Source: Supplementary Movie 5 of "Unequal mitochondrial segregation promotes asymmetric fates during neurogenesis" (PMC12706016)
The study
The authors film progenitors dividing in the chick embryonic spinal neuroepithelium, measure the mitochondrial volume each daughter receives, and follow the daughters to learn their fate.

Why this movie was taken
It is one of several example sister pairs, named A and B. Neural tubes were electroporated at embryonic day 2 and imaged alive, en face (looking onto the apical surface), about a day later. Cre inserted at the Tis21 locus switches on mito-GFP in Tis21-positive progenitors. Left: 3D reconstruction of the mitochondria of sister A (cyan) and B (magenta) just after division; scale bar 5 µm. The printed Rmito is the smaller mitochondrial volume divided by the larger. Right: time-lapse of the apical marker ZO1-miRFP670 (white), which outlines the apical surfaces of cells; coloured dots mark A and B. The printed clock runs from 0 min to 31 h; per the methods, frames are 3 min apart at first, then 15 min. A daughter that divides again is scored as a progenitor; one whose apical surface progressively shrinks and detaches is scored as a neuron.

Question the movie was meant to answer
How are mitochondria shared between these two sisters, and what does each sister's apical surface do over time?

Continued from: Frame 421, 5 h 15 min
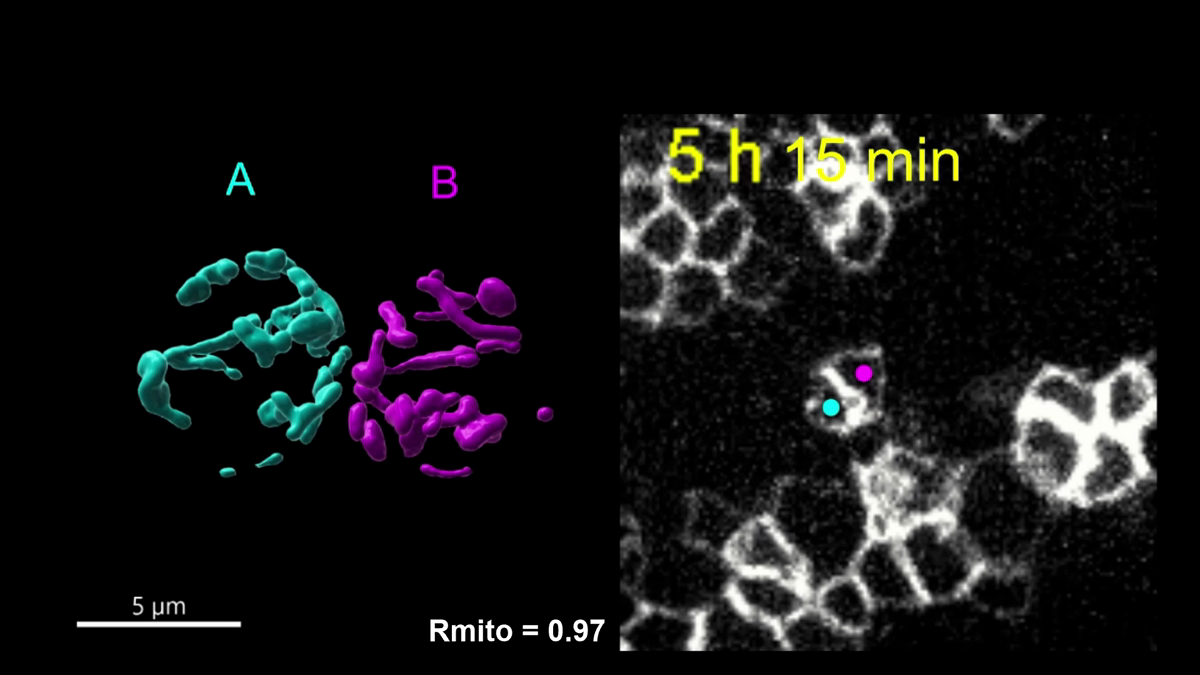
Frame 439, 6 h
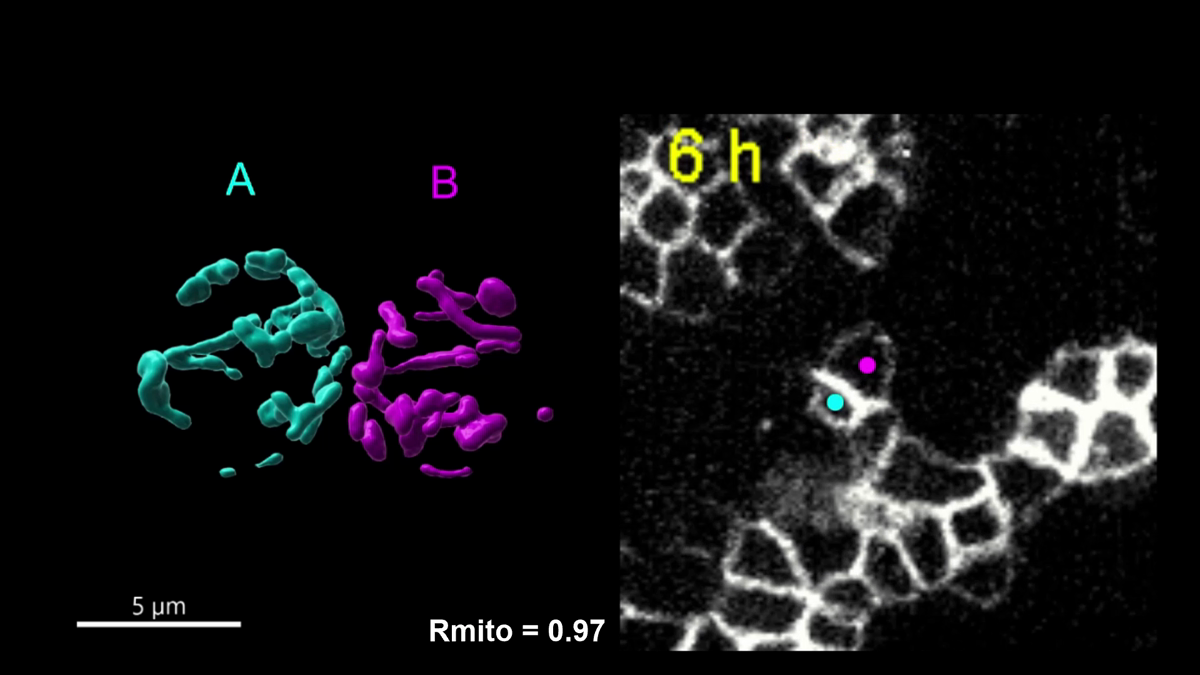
The sisters' apical faces are now diverging in size while both stay anchored. From 5 h 30 min to 6 h, B keeps opening into a larger, rounded face bounded by thin ZO1 edges. A stays a small, compact ring, and its border with B lengthens into a straight, dense bar. B's growth probably reflects relaxation or added apical membrane, or pull from neighbours; none is measured. A is still closed and shows no clear steady shrinkage, so this is a size difference rather than withdrawal, arising despite nearly equal mitochondrial inheritance.

Junctions nearby also reorganise. A small face now links the pair to the lower cluster, and sharply outlined faces bridge that cluster to the dense group beyond. A large face in that group becomes smaller by 5 h 45 min as a bright border appears below it, possibly through division or displacement. The diffuse ZO1-positive body shifts off the face it covered, revealing an open, intact outline, which fits material lying over that cell.

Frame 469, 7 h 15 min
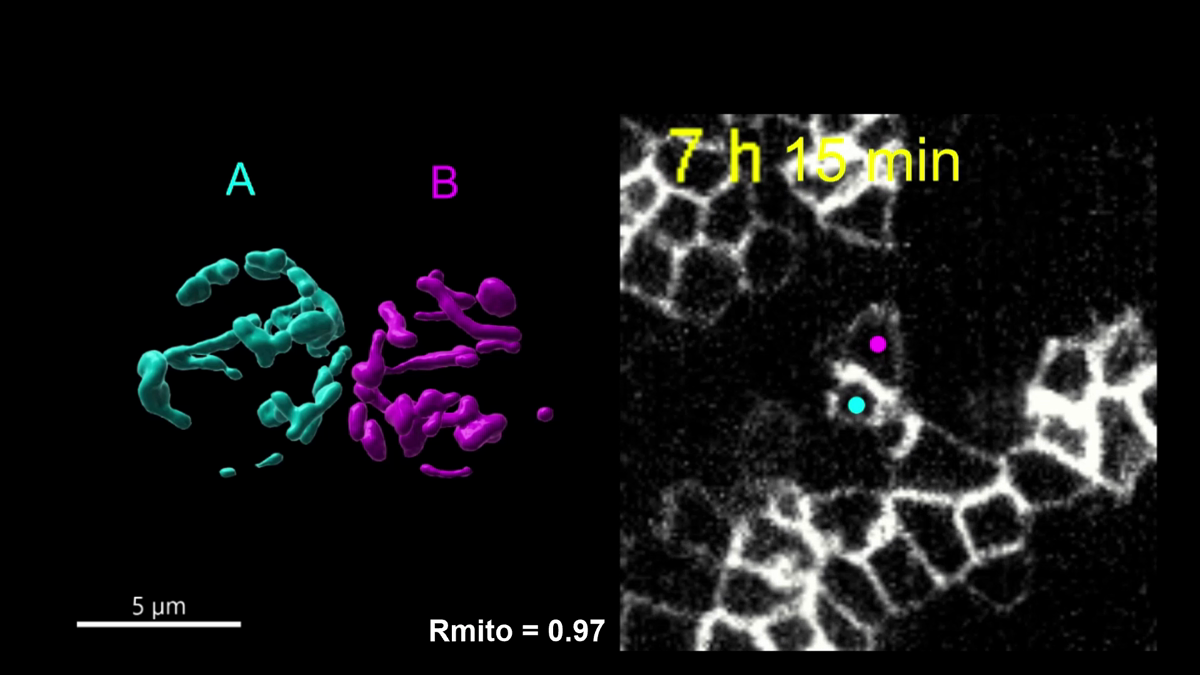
The size difference between the sisters persists, with both still anchored. B keeps a larger face bounded by thin ZO1 edges, though it narrows to a triangle by 7 h 15 min. A stays a small ring with denser ZO1 and shows no steady shrinkage. Their shared border is straight at 6 h but kinked and uneven by 7 h, so tension around it has probably changed. This asymmetry, despite near-equal mitochondrial volumes, still does not reveal fate.

The adjoining neighbour probably contributes to that change: from 6 h 30 min it forms a long, straight edge reaching the foot of the pair, while its border facing A shortens into a bright hook.

In the dense cluster to the right, one face shrinks to about a third of its opening between 6 h 30 min and 7 h, enclosed by thick ZO1, as the face beside it lengthens. This fits apical constriction, but it has widened slightly by 7 h 15 min, so it may be a pulse rather than the start of an exit. The diffuse body drifts farther along the lower cluster, uncovering intact junctions, which supports material lying above the surface.

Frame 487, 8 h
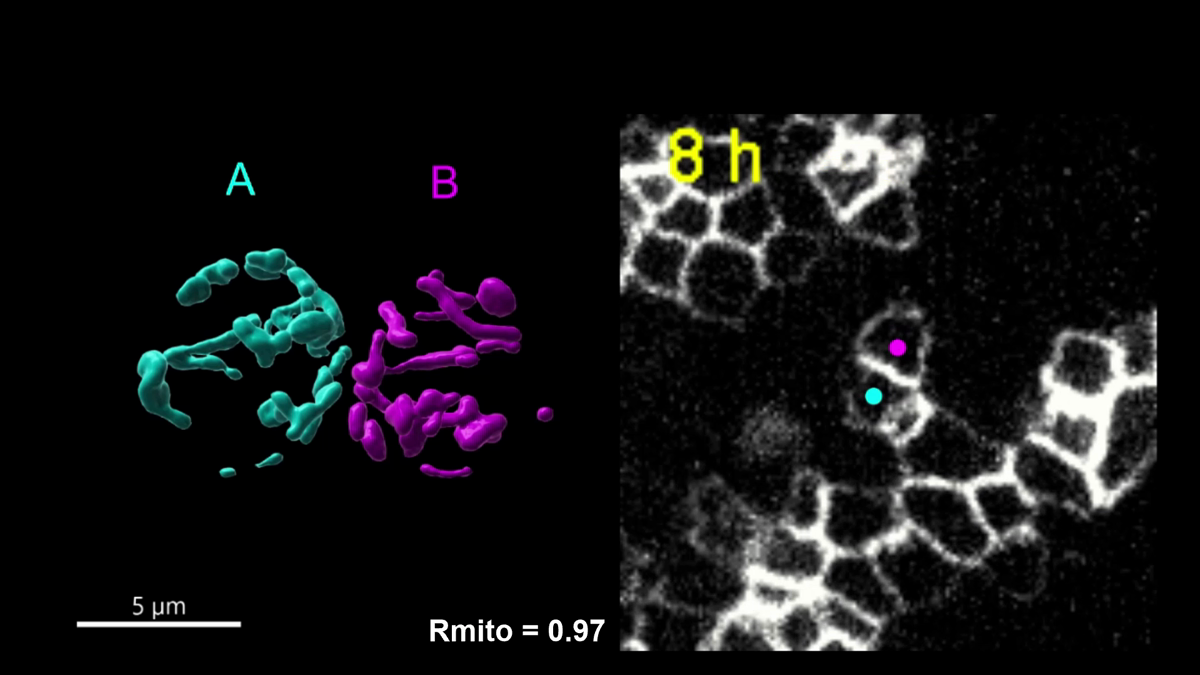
Sister A is now opening its apical face, narrowing the size gap with B while both stay anchored. The compact, thick-edged ring of 7 h 15 min widens by 7 h 30 min, and its ZO1 belt becomes thinner and less intense through 8 h. This argues against A having begun a steady constriction, and may reflect lower tension or added apical membrane. The kinked border between the sisters straightens into a thin, even line, and B's triangle rounds out with a clearer outer edge. Equal mitochondrial inheritance is again matched by fairly similar surfaces, with fate still open.

The bright hook beside A, which I read as a shortened border of the neighbour, closes into a tiny ring by 7 h 30 min. It more likely belongs to a separate small face wedged beside A, although a ZO1-rich fold remains possible. Haze partly fills it by 8 h, but there is no sign of detachment.

In the dense cluster, the constricted face is smallest again at 7 h 30 min and then reopens by 8 h, so its constriction is a reversible pulse so far, not an exit. A diffuse ZO1 haze thickens to the left of the pair, perhaps an out-of-focus cell or shed material.

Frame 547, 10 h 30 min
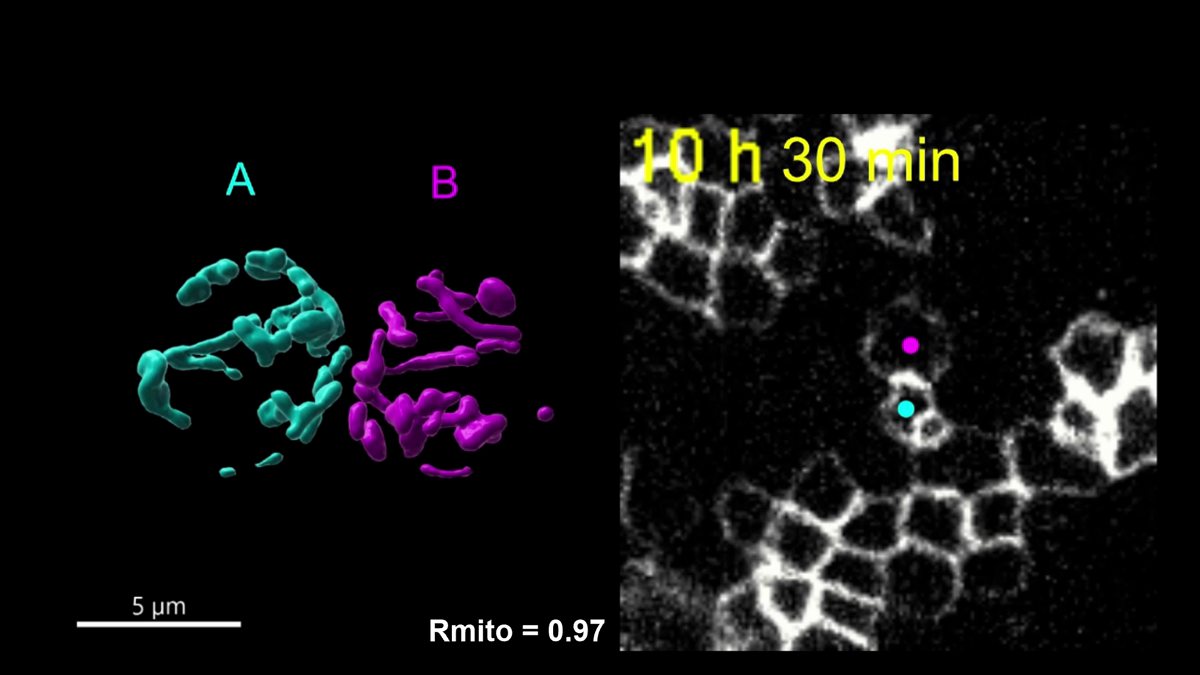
Sister A is constricting its apical face again while B expands, so the sisters are diverging more clearly than at 6 h. A stays fairly open until about 9 h, then tightens into a small ring with dense ZO1 by 10 h, so its 8 h opening was temporary and no longer argues against constriction. B widens over the same period into a rounder face with a fainter, thinner ZO1 belt, reaching more than twice A's area, as expected if similar junction material is spread around a longer perimeter. Their long, oblique border shortens to a dense cap between them, which probably reflects contraction on A's side. A may be starting to withdraw, but it has shrunk and reopened before and is still attached. Near-equal mitochondrial inheritance is not keeping the surfaces alike.

The tiny ring beside A persists, favouring a separate small face over a fold. In the dense cluster, the face that had reopened by 8 h stays open to about 10 h, then narrows again by 10 h 30 min. The haze left of the pair drifts toward the lower cluster and is gone by 9 h 15 min, which fits shed material better than a resident cell.

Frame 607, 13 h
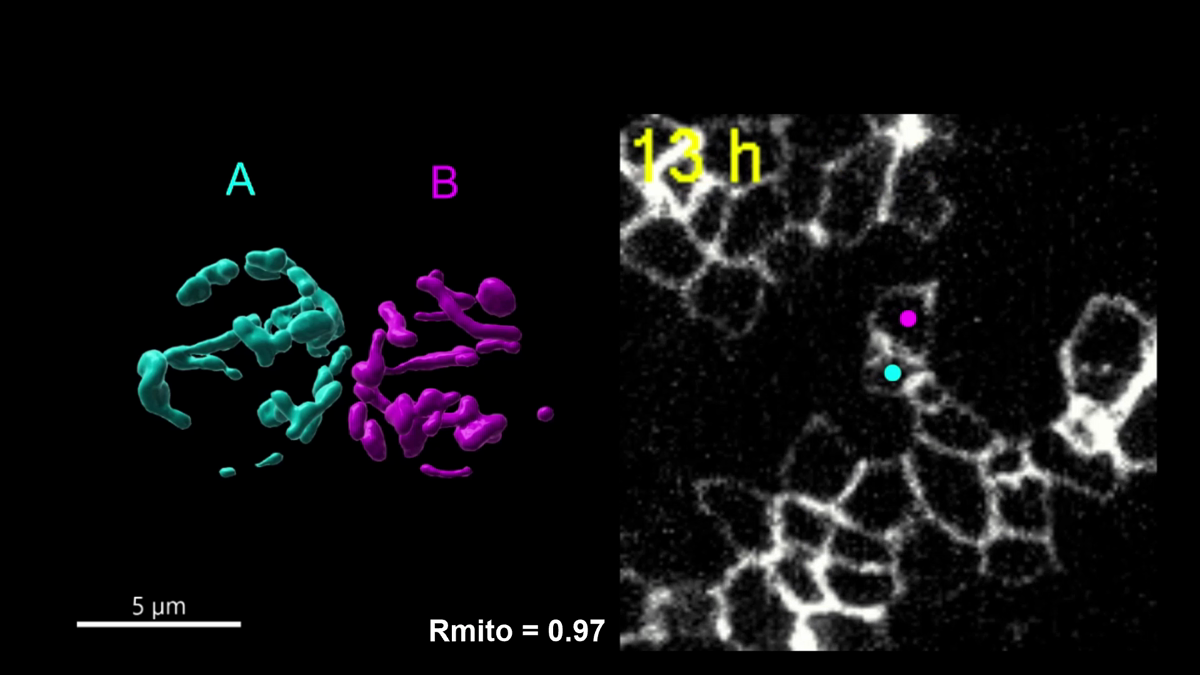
The sisters' size gap is narrowing again, this time because B is contracting. B's face stays large, with faint ZO1, until about 11 h 15 min, then shrinks stepwise to a small triangle by 13 h as its belt becomes easier to trace, consistent with junction material being packed into a shorter perimeter. A reopens into a wider ring at 11 h 45 min to 12 h, then narrows and its outer edge dims by 13 h. A's tightening by 10 h was therefore not the start of steady withdrawal. Both remain attached, so these swings still do not reveal fate.

The tiny ring beside A flattens, then is a clear ring again at 13 h, next to a newly visible elongated face joining it to the lower cluster.

In the dense cluster, the previously shrinking face closes to little or no visible opening amid thick ZO1, strengthening the case for apical constriction, though detachment is not proven. The face above it enlarges and rounds, possibly before mitosis; a bright ZO1 spot leaves its edge and fades inside, perhaps internalised junction material.

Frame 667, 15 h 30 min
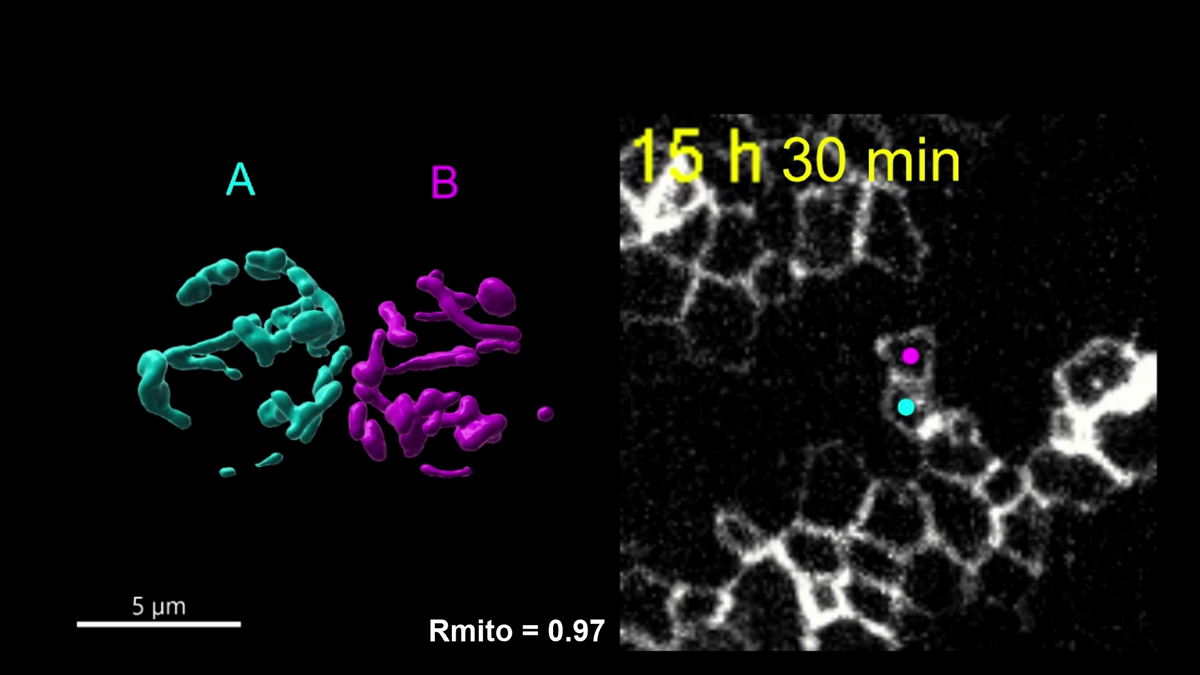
Both sisters now hold small, similarly sized apical faces, so the large gap seen around 10 h 30 min has mostly gone. B's contraction has not run on to closure: its triangle rounds out by 13 h 45 min and is a compact four-sided face by 15 h 30 min. A's ring is traceable again from 13 h 45 min and stays open, so its dim edge at 13 h was not detachment. Their oblique, dense ZO1 border shortens, turns and weakens after 14 h 30 min, probably as neighbours change the pull on it. More than 15 hours after equal mitochondrial inheritance, neither sister has divided or left.

The tiny face beside A is squeezed into dense ZO1 by 14 h 30 min, possibly constricting.

In the dense cluster, the large face shrinks instead of dividing, weakening my pre-mitotic reading, and its internal spot is visible again. A small opening persists below it, so detachment there also looks less likely. At the lower cluster's edge, a triangular face narrows to a small ring, consistent with apical constriction.

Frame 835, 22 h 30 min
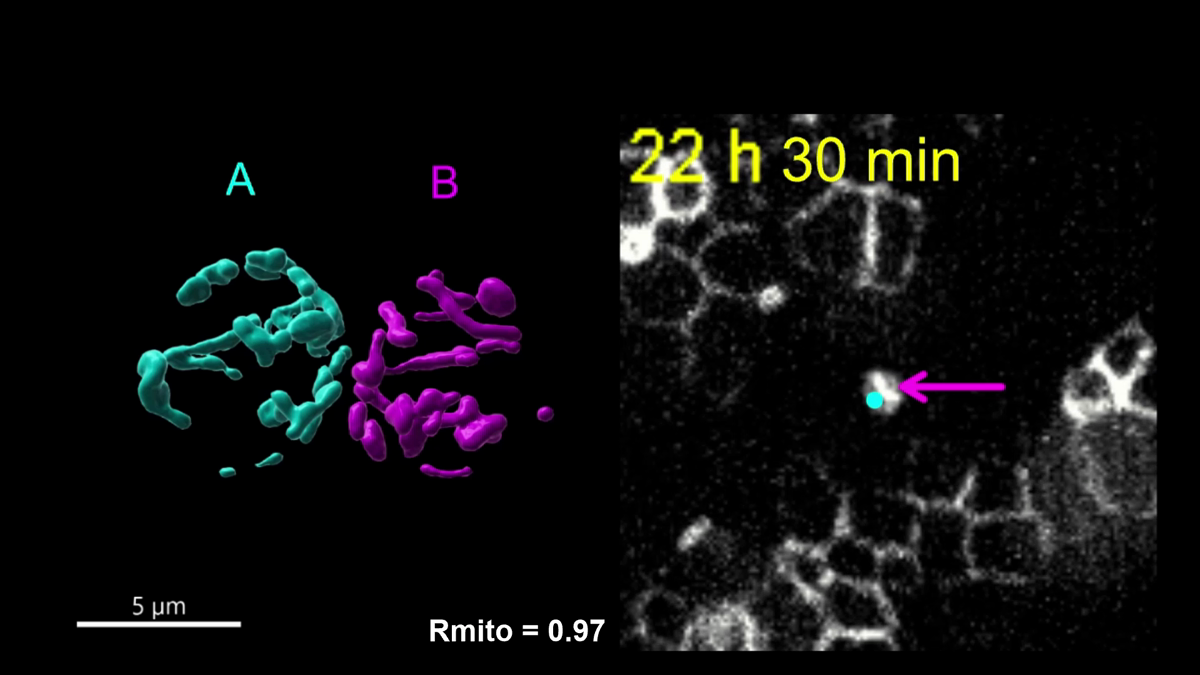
Both sisters are now constricting their apical faces together, the first sustained shrinkage of the pair. At 16 h 30 min each still has an opening. By 17 h 45 min both have lost more than half their area, and by 20 h they form one short, ZO1-dense body that collapses to a compact spot by 22 h 30 min. Actomyosin probably cinches the belts, packing ZO1 into a shorter perimeter. Unlike earlier swings, this runs for about six hours without reopening, as expected of daughters becoming neurons. An arrow replaces B's dot from 22 h 15 min, presumably marking its detachment, but bright ZO1 remains there, so I cannot separate B's last attachment from A's. A is still marked. Equal mitochondrial inheritance now accompanies similar withdrawal behaviour.

Neighbours leave too. The tiny face beside A separates from it, shrinks to a spot by 19 h and is gone by 20 h, probably detached. In the dense cluster, the repeatedly constricting small face closes to a solid ZO1 body by 17 h 45 min, pulls away from the cluster at 19 h 15 min and is gone by 19 h 45 min, the clearest neighbour exit so far. A small ring in the upper group also closes to a dot. Later, haze fills a large face in the dense cluster, which could be mitotic rounding or a focus shift.

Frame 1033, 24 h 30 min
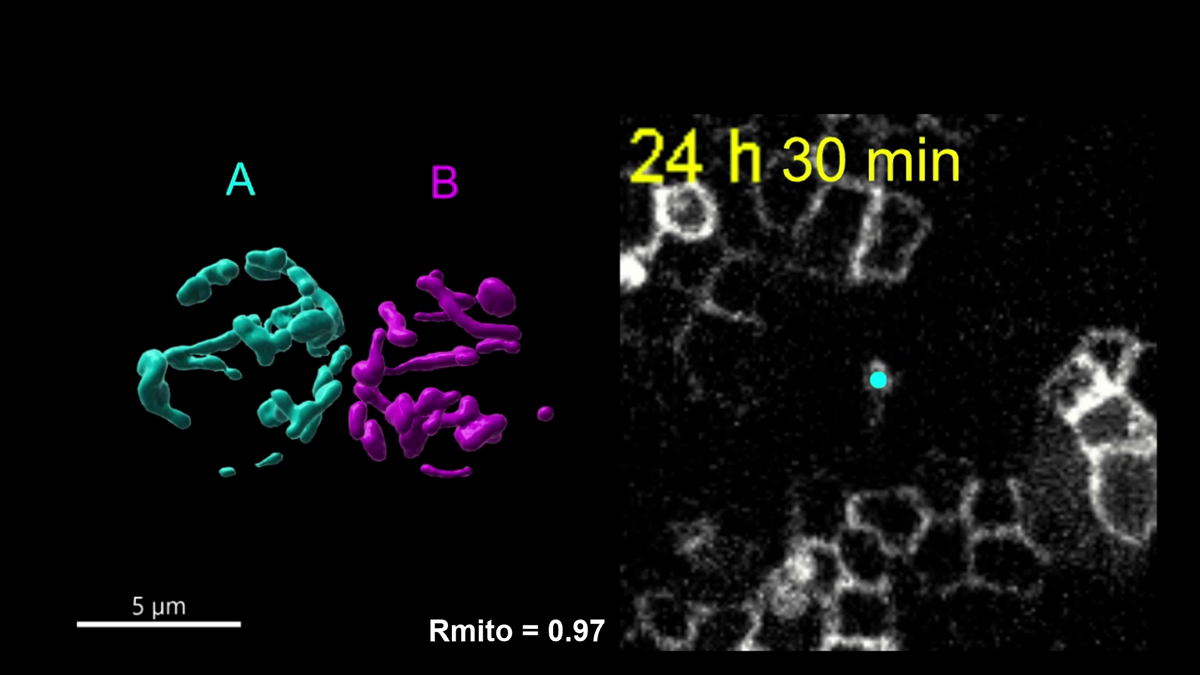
Sister B completes its withdrawal, and the authors score it as a neuron at 24 h 15 min. The pair's compact ZO1 body is still bright at 24 h, then loses about half its signal in a single 15 min step, leaving a faint spot. Slow constriction thus ends in a quick loss of junctional ZO1, probably as B's last apical attachment is dismantled or pulled below the imaged plane. The arrow shown since 22 h 15 min therefore pointed to B's final stage rather than completed detachment. What remains is assigned to A, a dim point without a visible opening, apparently close to leaving too; equal mitochondrial inheritance still goes with similar behaviour.

In the dense cluster, the hazy large face loses its outline around 22 h 45 min and is crossed by a bright new border by 23 h 15 min, leaving two adjoining faces. This favours mitotic rounding followed by division over a focus shift, so neighbours still proliferate while B differentiates. The constricted dot in the upper group disappears, probably another detachment.

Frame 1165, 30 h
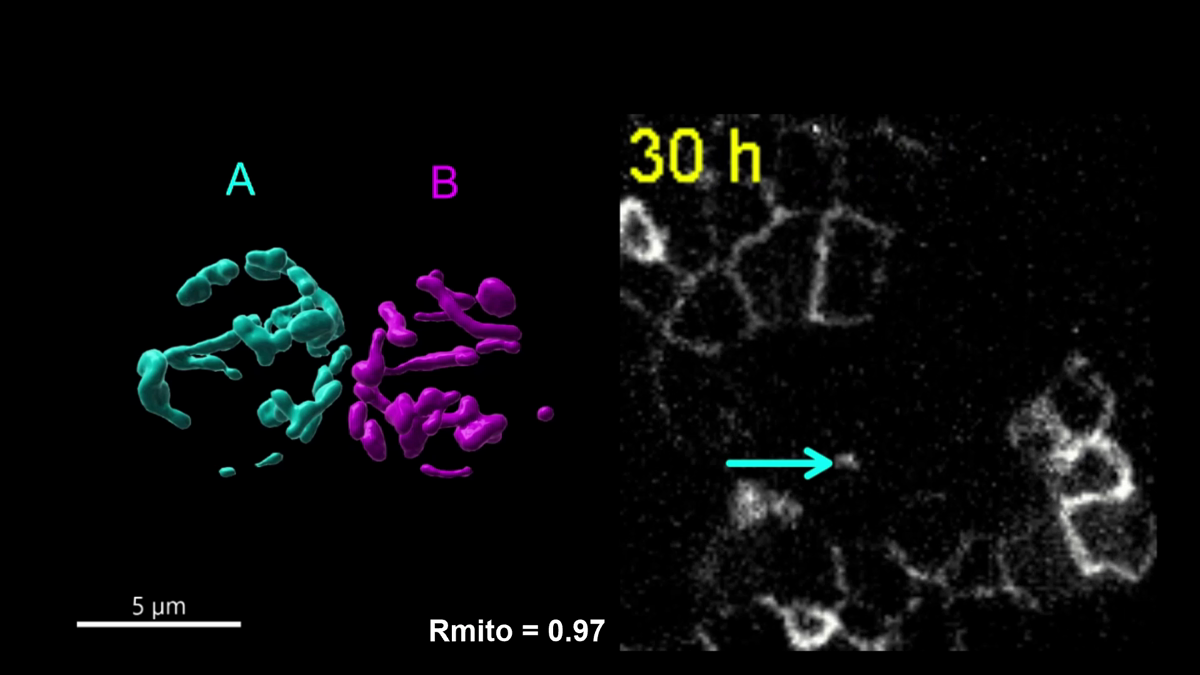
Sister A is in the last stage of withdrawing from the apical surface, and it takes longer than B. No lasting opening reappears after 24 h 30 min: its ZO1 stays a compact spot, marked by an arrow instead of a dot from 28 h. The spot changes little until about 29 h 30 min, when it briefly looks like a tiny ring, then fades to a faint speck by 30 h. So A was not as close to leaving as I suggested, keeping a residual ZO1 point for more than five hours after B's was gone. This fits a fully constricted junction belt held for hours before it is dismantled or carried below the imaged plane, rather than one about to reopen. A's withdrawal is not yet complete, but both equally supplied sisters have now followed the neuronal pattern, with different timing.

A's spot moves closer to the lower cluster, probably carried by surrounding cells. In the dense cluster, the two faces separated by the new border persist, and the smaller one widens after 25 h 15 min, which supports the earlier division there.

